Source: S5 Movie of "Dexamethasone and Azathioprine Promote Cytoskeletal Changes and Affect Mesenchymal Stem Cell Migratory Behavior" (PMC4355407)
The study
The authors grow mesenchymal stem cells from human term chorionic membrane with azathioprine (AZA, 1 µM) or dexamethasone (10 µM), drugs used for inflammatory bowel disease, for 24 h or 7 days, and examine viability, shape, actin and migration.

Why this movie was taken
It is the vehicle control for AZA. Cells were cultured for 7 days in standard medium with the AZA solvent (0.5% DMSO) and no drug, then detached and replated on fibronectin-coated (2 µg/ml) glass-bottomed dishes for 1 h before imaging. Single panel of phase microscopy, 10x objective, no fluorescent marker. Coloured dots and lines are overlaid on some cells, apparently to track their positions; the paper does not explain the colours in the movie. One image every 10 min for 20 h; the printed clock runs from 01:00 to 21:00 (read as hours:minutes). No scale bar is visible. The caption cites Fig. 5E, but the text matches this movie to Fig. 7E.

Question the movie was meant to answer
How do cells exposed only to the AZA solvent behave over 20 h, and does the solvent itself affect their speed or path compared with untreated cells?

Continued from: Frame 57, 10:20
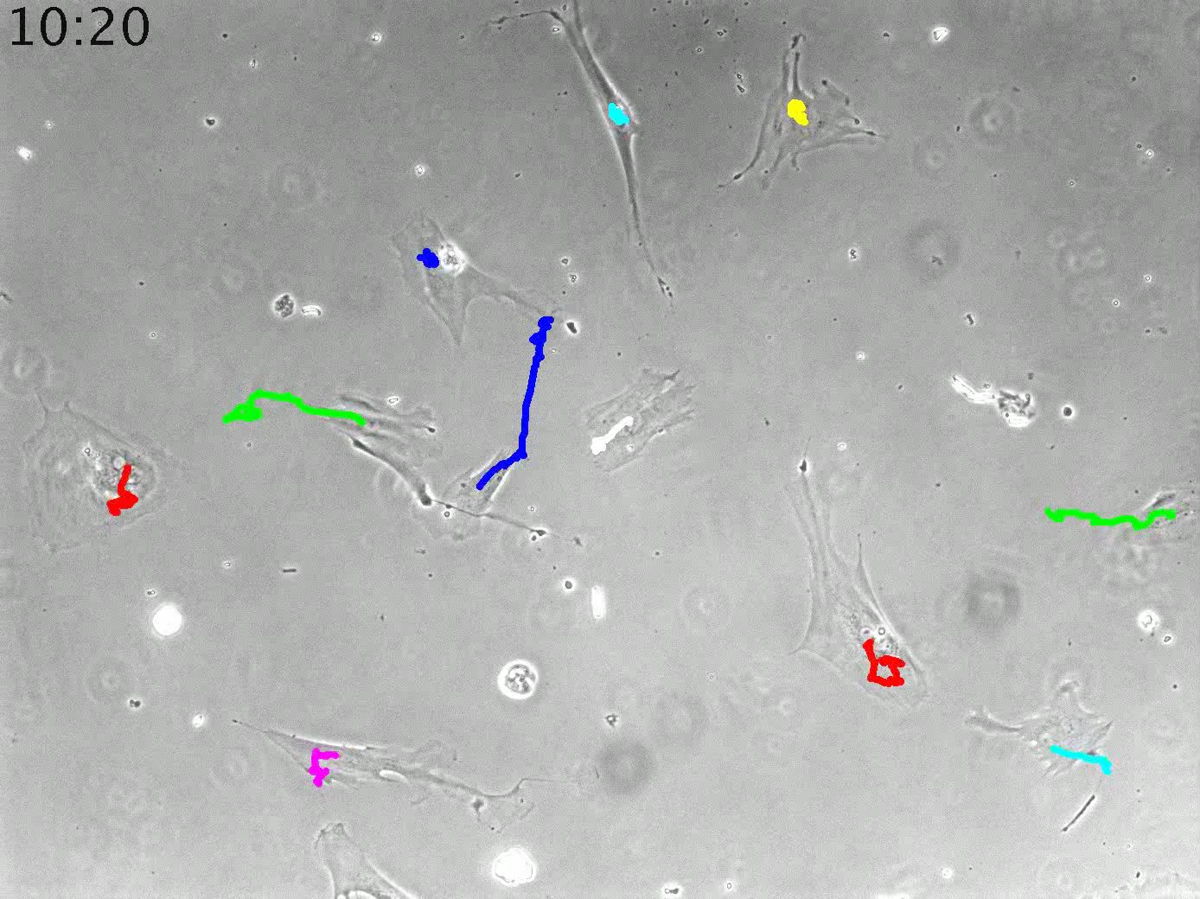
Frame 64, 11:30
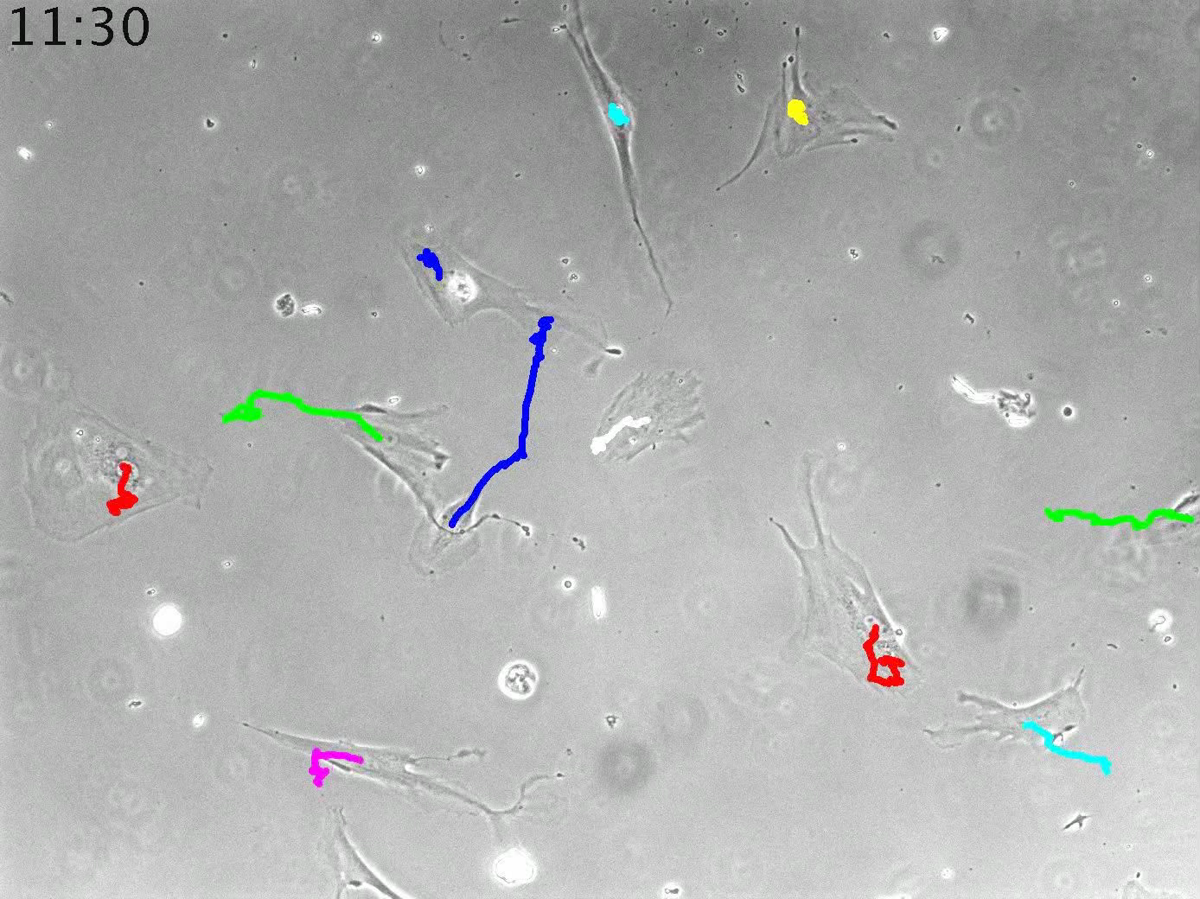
The central cell is now hauling its body across the neighbour's arm, completing what its lamella began. Its fan stays spread beyond the arm while the body steadily follows and reaches the crossing by 11:30, probably through Rac-driven growth in front and myosin II contraction behind. Contact has therefore not stopped it. The neighbour's arm bends at the crossing and its far part shortens into a beaded curve, so the passing cell probably drags it, although retraction by the neighbour itself could do the same.

The cell above reverses its earlier shortening: its process regrows, flares into a small fan by 11:10, then narrows to a dark-tipped end by 11:30. Its body edges that way as another arm retracts.

The presumed daughter travels toward its branching arms, and its abandoned rod collapses into a scrap, probably releasing stored tension. The re-polarising broad cell loses its knobbed tip by 11:00 and now carries two splayed arms, so its front remains undecided, with little displacement.

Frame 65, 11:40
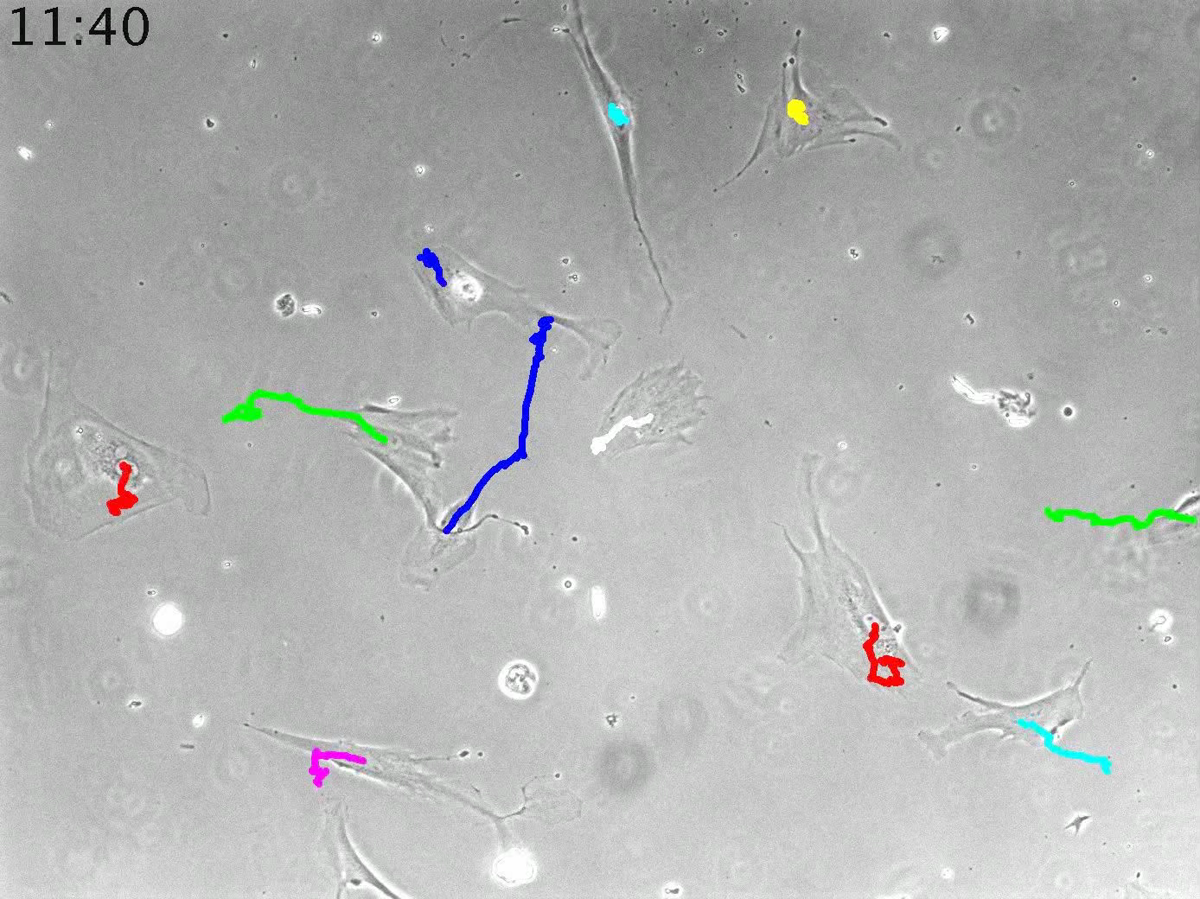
Several of these cells are reopening protrusions that had narrowed, so a dark, condensed tip does not commit an arm to withdrawal. The cell above the central pair shows this best. Its dark-tipped process flattens within ten minutes into a thin, two-lobed fan, while its body creeps the same way. Probably the tip kept some adhesions to fibronectin, so renewed Rac-Arp2/3 growth could spread it again as local myosin tension eased. The long cell near the lower edge likewise fills the curved end of its thin arm with a lamella, and the largest cell gains a pointed corner and a thin side lobe without moving its body.

The central cell's fan advances farther beyond the neighbour's arm, but its body gains only slightly, so protrusion outpaces translocation. The arm's beaded end stays put, which suggests it is still anchored. The presumed daughter continues toward its spreading arms while its trailing process lengthens, indicating that rear release lags.

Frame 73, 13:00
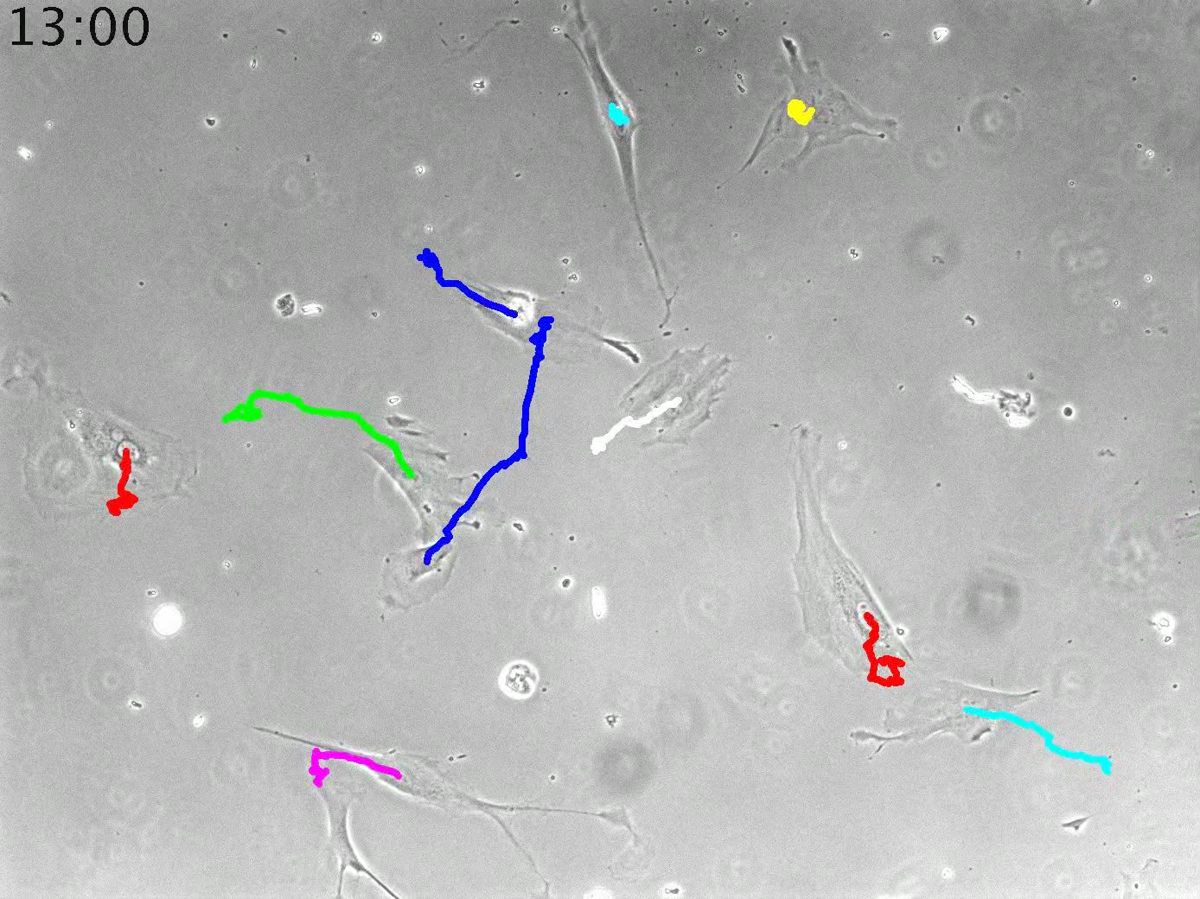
More of these cells now turn polarity into travel, as fronts settle and rears let go. The presumed daughter advances behind its leading arms while its rear process shortens, so the lagging release I noted is catching up. The re-polarising broad cell draws in its side arm by about 12:20 and keeps one tapering lamella, but its body barely follows.

The central cell clears its neighbour's arm, which loses its link to its terminal bead between 11:50 and 12:10. The arm recoils to a stub, so the bead was anchored, as suggested. The neighbour then creeps toward the crossing.

The cell above glides steadily, although its leading arm repeatedly fails near other cells. Its fan thins to a dark knob by 12:20, an arm respreads to the serrated-edged cell by 12:50, then condenses into a rod by 13:00. Contact-induced retraction is possible, but this arm also collapsed when free.

The far-side cell leaves the field, ending its track, so track lengths here understate the most mobile cells.

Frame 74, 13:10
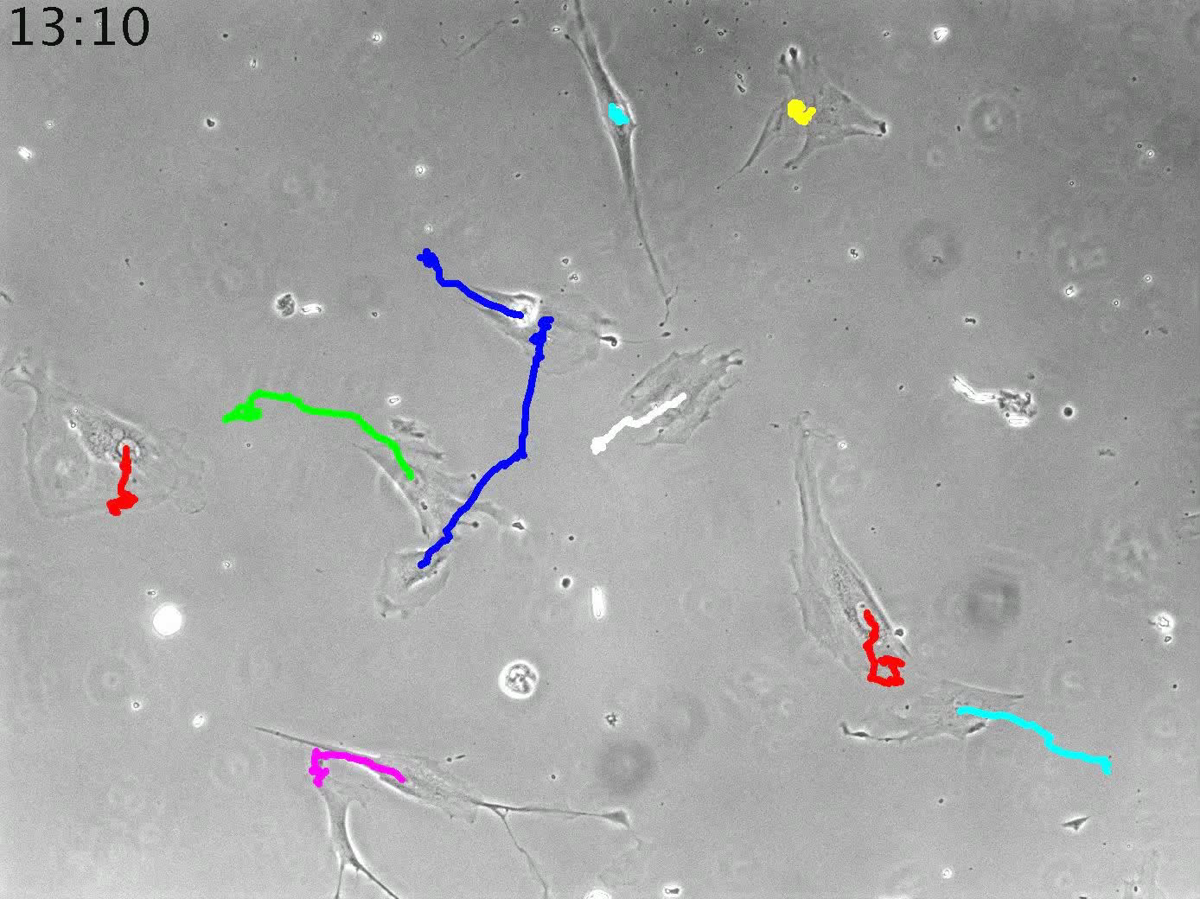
These cells keep converting polarity into travel, but in ten-minute steps of only a small fraction of a cell length. The presumed daughter shows front and rear coordinated: its leading arm reaches slightly farther, the small fork behind the tip disappears as a thin lamella borders the arm, and its rear process shortens as the body inches forward. Probably Rac-Arp2/3 growth in front is matched by myosin II-driven release behind. The re-polarising broad cell extends its long tip a little, with a faint lamella to one side, while its body barely follows.

Elsewhere, arms withdraw. The cell above the central pair shortens its rod to a dark knob clear of the serrated-edged cell, yet a thin lamella is already opening along its front and its body edges forward, so losing the arm does not end its advance. The previously nearly stationary many-armed cell near the upper edge also draws in two tips, without contacting a neighbour, so retraction does not require contact. The central cell's neighbour seems to regrow a thin process toward its abandoned bead, perhaps along retained fibronectin or membrane remnants.

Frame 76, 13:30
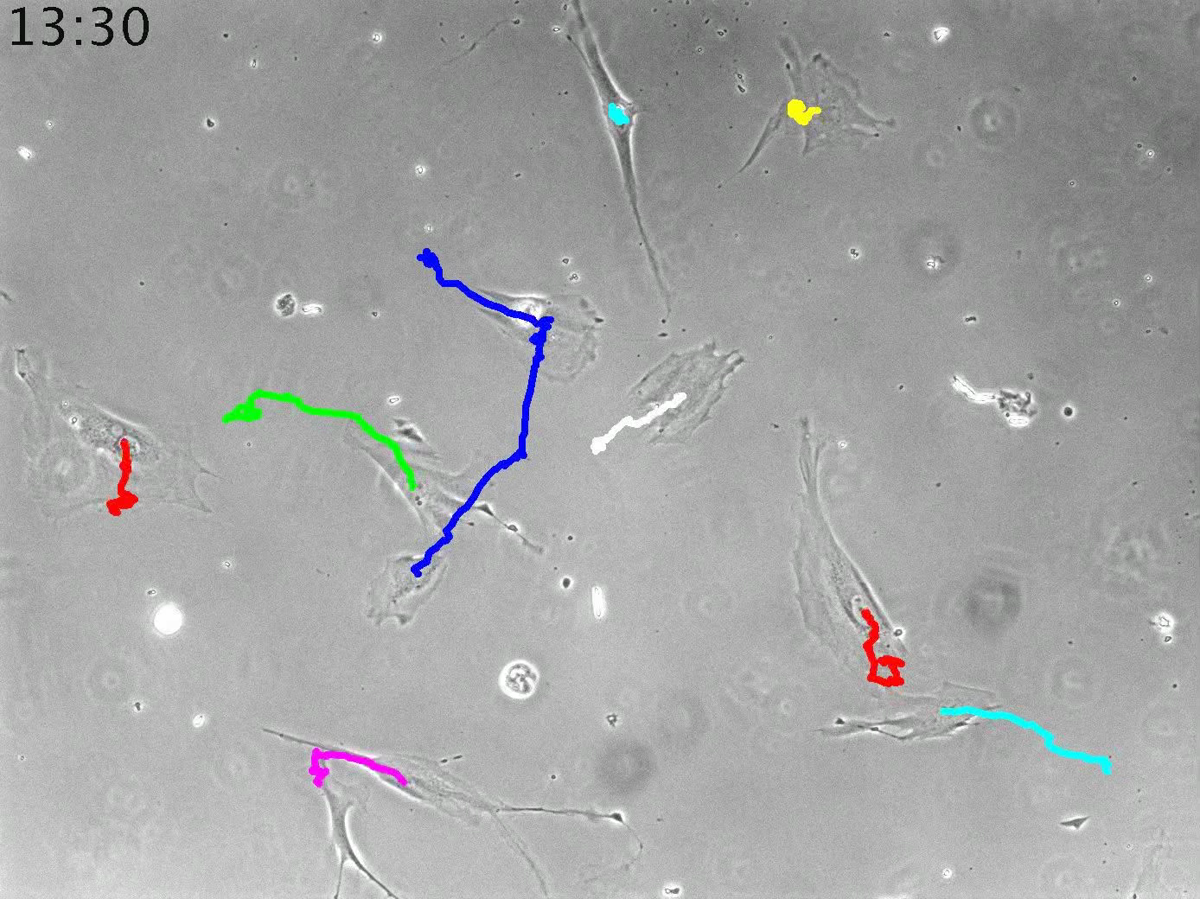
These cells are replacing narrow, failing arms with broader fronts. The cell above the central pair shows this best: its dark-knobbed rod is gone as a distinct arm by 13:20, and by 13:30 a rounded, thin lamella fans out around that side while the body advances into it. Probably Rac-Arp2/3 growth has spread along a wider edge, so losing one arm did not cost the cell its direction.

The many-armed cell near the upper edge also respreads, its condensed tips giving way to a ruffled, spiky margin by 13:30, but growth on several sides leaves its body in place. The withdrawal I noted there was brief.

The presumed daughter keeps front and rear coupled, extending its forked leading arms, shortening its rear process and carrying its body forward. The central cell's neighbour regrows its thin process to about the abandoned bead and beyond, supporting regrowth along the old path, though the frames cannot show whether it rejoined the remnant. The re-polarising broad cell still barely travels.

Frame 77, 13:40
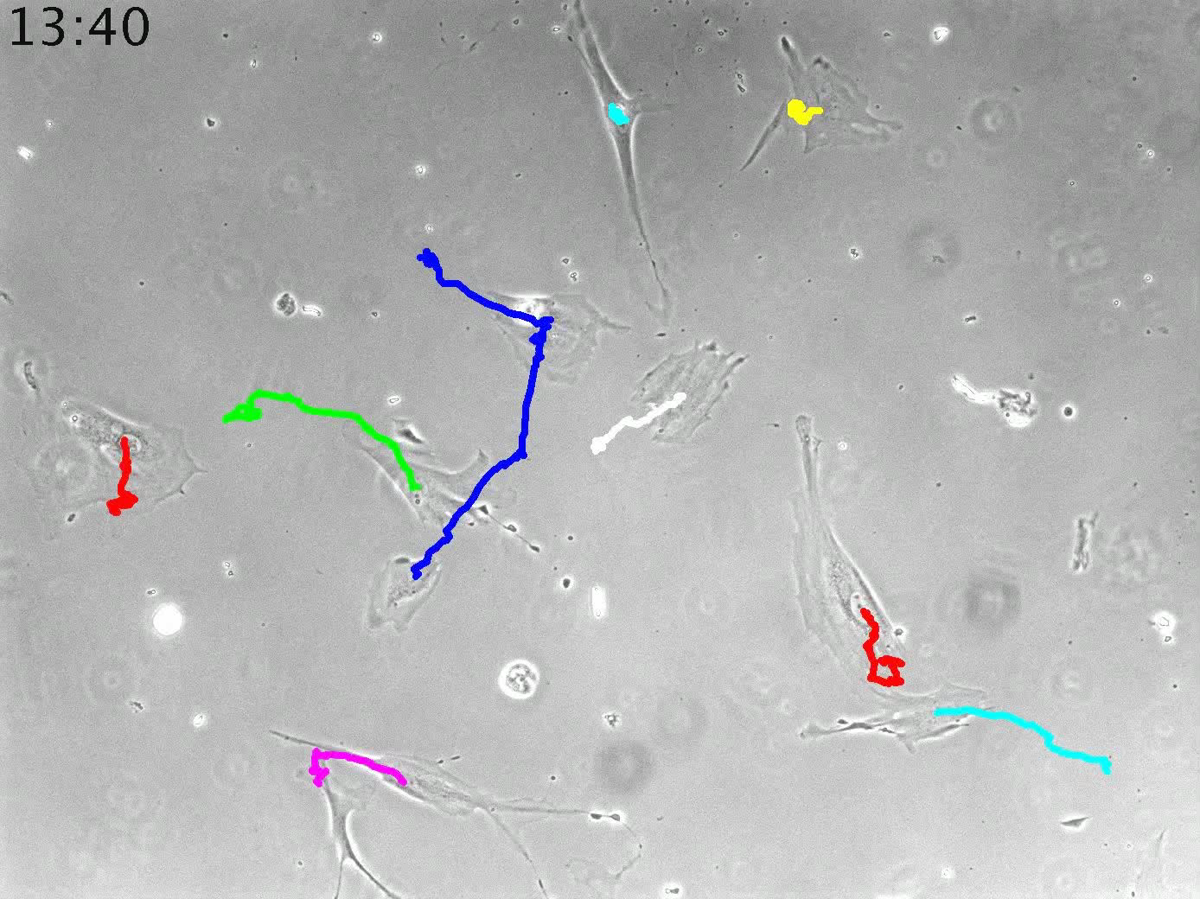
The largest cell has abruptly let go of one of its anchors, the clearest event of this interval. The long process at its upper corner loses its visible connection to the body, the corner pulls back into a blunt edge, and a short dark piece stays near the old tip. Probably the tip's integrin adhesions outlasted the thinned stalk, so myosin II tension broke the link or drew it too fine to see. The pointed corner toward its neighbours also shortens, yet the body hardly shifts, so this is release without travel so far.

The presumed daughter still couples front and rear, its leading tip reaching farther while the body inches after it. The cell above the central pair draws a narrow point from its broad fan without clear advance, so that front is sharpening again. The re-polarising broad cell's long arm narrows behind a blunt, spread tip, its body nearly fixed. The stationary spindle at the upper edge regrows a faint side branch, so its axis remains open to competition.

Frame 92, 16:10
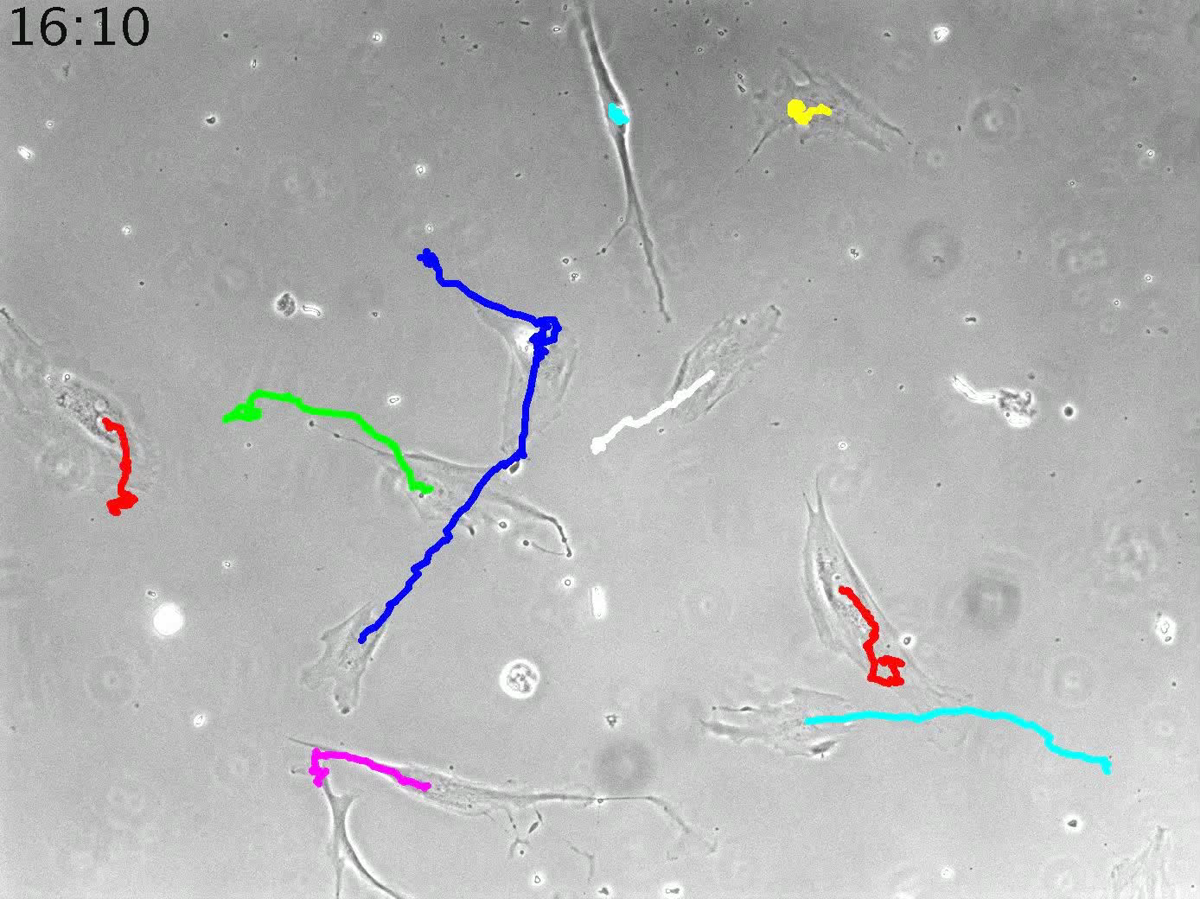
The cells that keep one broad front are the ones travelling now. The presumed daughter goes farthest, passing below the re-polarising broad cell behind forked lamellae, and the central cell advances steadily behind a lobed front. Probably sustained Rac-Arp2/3 growth stays coupled to myosin II rear release.

Thin arms fail more readily. The broad cell's long arm condenses by 14:00 and breaks by 14:30, leaving a fragment behind, so its tip was probably still anchored. Two fine spikes then grow from the stump, and the body still edges that way, so direction outlasted the arm.

The cell above the central pair turns instead of gliding on: its fan swings round by 15:00 and sends a process to the neighbour's arm by 15:40, which shortens to a dark knob by 16:10. Contact-induced retraction is possible, though free arms fail similarly.

The largest cell regrows toward its lost anchor and elongates by 16:10 as its body begins to follow, so that release did not end polarity there. The upper-edge spindle stays put.

